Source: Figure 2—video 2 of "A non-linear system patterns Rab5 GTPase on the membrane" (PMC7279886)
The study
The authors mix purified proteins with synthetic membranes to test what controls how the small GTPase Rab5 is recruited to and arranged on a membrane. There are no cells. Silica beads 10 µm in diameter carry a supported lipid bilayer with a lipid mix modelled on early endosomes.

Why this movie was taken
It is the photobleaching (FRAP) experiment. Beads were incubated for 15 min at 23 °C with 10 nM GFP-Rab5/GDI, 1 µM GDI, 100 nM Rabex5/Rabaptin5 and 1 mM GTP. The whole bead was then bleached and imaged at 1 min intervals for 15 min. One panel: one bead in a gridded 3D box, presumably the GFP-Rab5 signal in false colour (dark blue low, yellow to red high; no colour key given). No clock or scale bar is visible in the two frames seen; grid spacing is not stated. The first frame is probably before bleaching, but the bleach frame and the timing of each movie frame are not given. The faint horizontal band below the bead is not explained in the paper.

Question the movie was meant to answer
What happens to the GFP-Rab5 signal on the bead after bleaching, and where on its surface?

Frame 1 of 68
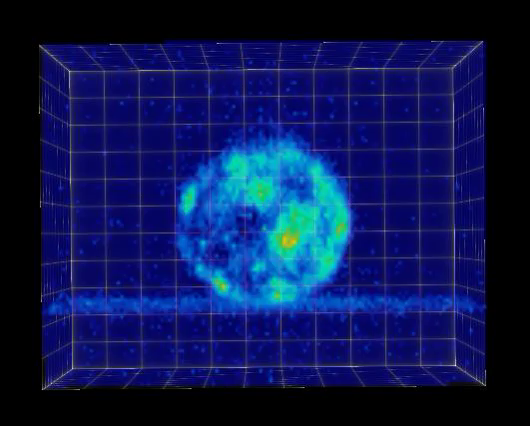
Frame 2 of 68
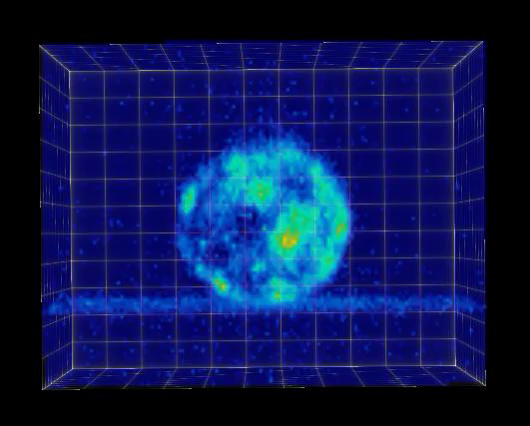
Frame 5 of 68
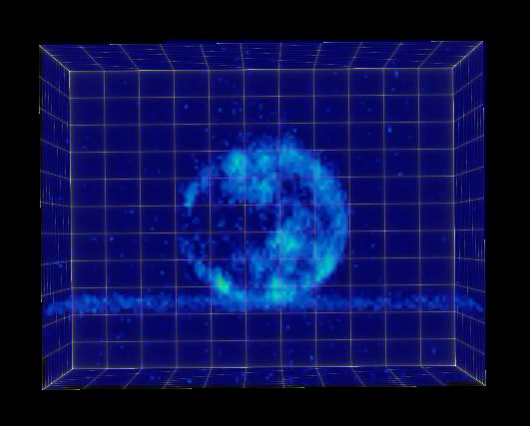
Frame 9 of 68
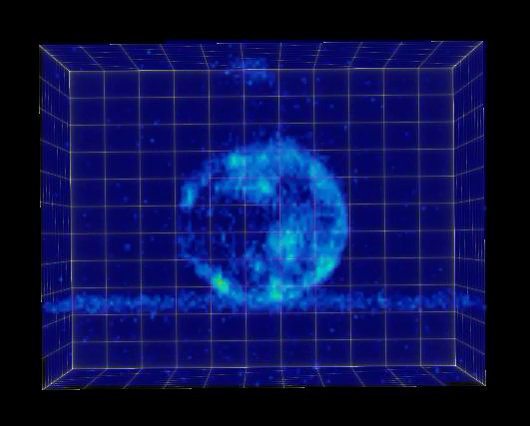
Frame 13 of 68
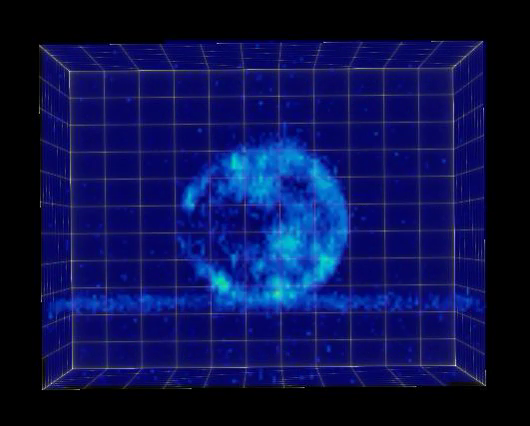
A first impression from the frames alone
The pre-bleach Rab5 map is redrawn in place as signal slowly and incompletely returns. Seen: after the bleach, GFP-Rab5 signal rises over about 14 one-minute volumes at the sites occupied before, with no new patch. The earlier notes estimate that roughly a third to two-fifths of the loss returns on the display scale. Established: bleached molecules can stay bound, so a rise in the bead's total needs fluorescent protein from outside the bead. Inference: the patches exchange with the GDI-bound pool while something longer-lived marks their position, probably retained Rabex5/Rabaptin5 and Rab5-GTP. A lipid-anchored protein on a fluid bilayer would otherwise be expected to smooth out. Partial bleaching leaves a ghost of the map, so the added signal is the evidence, not the pattern itself.

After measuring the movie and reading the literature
Bleached Rab5 patches refill where they were
On one bleached bead, glowing Rab5 slowly and partly returned to 7 of 8 original patches and also to the dim surface between them, as the authors already report for the patches; two of the patches listed as refilled had barely been bleached.

Rab5 coats this lipid-covered bead in patches. The first reader saw the patches return in place after bleaching and asked whether something marks their position. The return is real, but it is what the authors made the movie to show, and they state and plot it. What causes it is not tested here: there is no fixed-sample control, no lipid bleaching and no channel for Rab5's partners on this bead.

The file holds one volume before the bleach and fifteen after. On a display scale, the bead's mean falls to 0.54 of the start and climbs to 0.72, about 38% of the loss, or 30-44% depending on how the display maps brightness. Seven of eight patches rise in later volumes, four of them firmly. So do three of three dim areas. No new patch appears. The authors' curve (n = 27) shows a weaker return, about 19% of the loss (read by eye).

Several measurements go against the description. The bleach was uneven: 28% of the signal survived just above mid-height, but 82% at the bottom. Four of eight patches kept 77-82% of their signal, and the lower-left spot never rises. The pattern matched the original at r=0.80 in the first volume after bleaching, so its shape alone says little.

The added signal says more. It tracks what was lost (r=0.72 in later volumes; 0.54 with the height trend removed, null maximum 0.49). That fits exchange, in which dark molecules leave and bright ones arrive. The fit is imperfect: places that kept most of their signal regained a smaller share, 23% against about 40%. The bleached coverslip band does not recover, and published GFP reversal is smaller and faster. Supply from solution is therefore likeliest, about 80%.

The long-lived Rabex5/Rabaptin5 mark is inference. Bleaching destroys light, not protein, so steady exchange would preserve the map without it. Domains do need the complex to form, and Rabaptin5 is enriched in them, which makes the idea reasonable. An immobile bilayer is also open.

One detail is absent from the passages I read. At mid-height, bright surface regains at least about as large a share of its loss as dim surface, and is ahead midway. If true in raw data, patches would not hold Rab5 longer than their surroundings, unlike the largely immobile Rab5 of converging domains in cells. One bead, a projection and an unknown display scale make this one in five.

The single other movie has no bleach, so repetition could not be tested.

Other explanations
1. Ghost of an incomplete, uneven bleach. Explains much of the pattern (r=0.80 at once; 4 of 8 patches kept 77-82%) but not the rising total or the gain map. True of the pattern; <3% as the sole cause of the rise.

2. Reversible GFP photobleaching in place. It would also give gain proportional to loss. Against: the bleached coverslip band does not recover, though its identity is unverified and acquisition bleaching could mask a small recovery; H2B-GFP whole-nucleus bleaches recovered 6.5-16%, on a time scale of seconds. The deciding fixed-sample control is missing. About 9% as main cause.

3. Lateral diffusion from the less-bleached top and bottom. Against: total rises and retained blocks do not dim. About 3% as main cause; a contribution is possible.

4. Continued net accumulation. For: Fig 2H shows slow growth at 5-15 min, and 3 of the 4 little-bleached patches rise slightly (lower-right p=0.003, upper A p=0.02, bottom p=0.04). Against: those rises are small and the lower-left spot is flat. About 6% as main cause.

5. Display rescaling or drift. Against: the far-left band falls (peak 0.142 to 0.098) while the bead rises, and background spread is constant. About 1%.

6. Immobile or broken bilayer holding the patches still. Not tested. My word search found no lipid FRAP in the paper. The reporting form says defect-derived domains were excluded and supplement DiD maps of other beads are uneven but continuous or partly patchy; this bead's DiD channel is not shown. Open as to why patches stay put; it does not compete as the source of new signal.

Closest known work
PMC7279886 (source; opened): nearest; same movie, result and conclusion. Left over: the uneven bleach and the comparison of recovery in patches and between them.

PMC8106955 (opened): EGFP-Rab5 single-endosome FRAP in cells, 78% mobile before conversion; 80% immobile in converging domains and with GFP-Rab5Q79L. Same kind of test; differs in being in cells and in finding domains less exchangeable.

PMC12048676 (opened in passages): reconstituted Cdc42 with RhoGDI; arrival unaffected by GEF, activation causes accumulation, effectors give retention. Different GTPase; it would lead one to expect slower turnover in active patches.

PMC4169462 (opened): H2B-GFP whole-nucleus bleaches recover 6.5-16% by photoswitching; basis for rival 2.

PMC7239660 and PMC6758843 (abstracts only): Rab conversion and GEF-effector feedback; no matching FRAP seen.

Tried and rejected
- Correlation with the pre-bleach map as evidence of redrawing: rejected, already 0.80 just after the bleach.
- Gain against the first post-bleach volume shares noise with the loss map; replaced by slope over volumes 3-15.
- Rotation null reached r=0.63 because of the broad height and disc trend; replaced by height-removed circular shifts.
- 'Each place regains the same share of its loss': withdrawn. The share falls from about 0.40 to 0.23 with retained signal and to 0.16-0.19 at top and bottom rows, and bright areas lead midway.
- Photoswitching as main cause: coverslip band as internal control shows no recovery, but this is not a substitute for a fixed sample.
- Digitising Fig 2I failed; its values are read by eye.

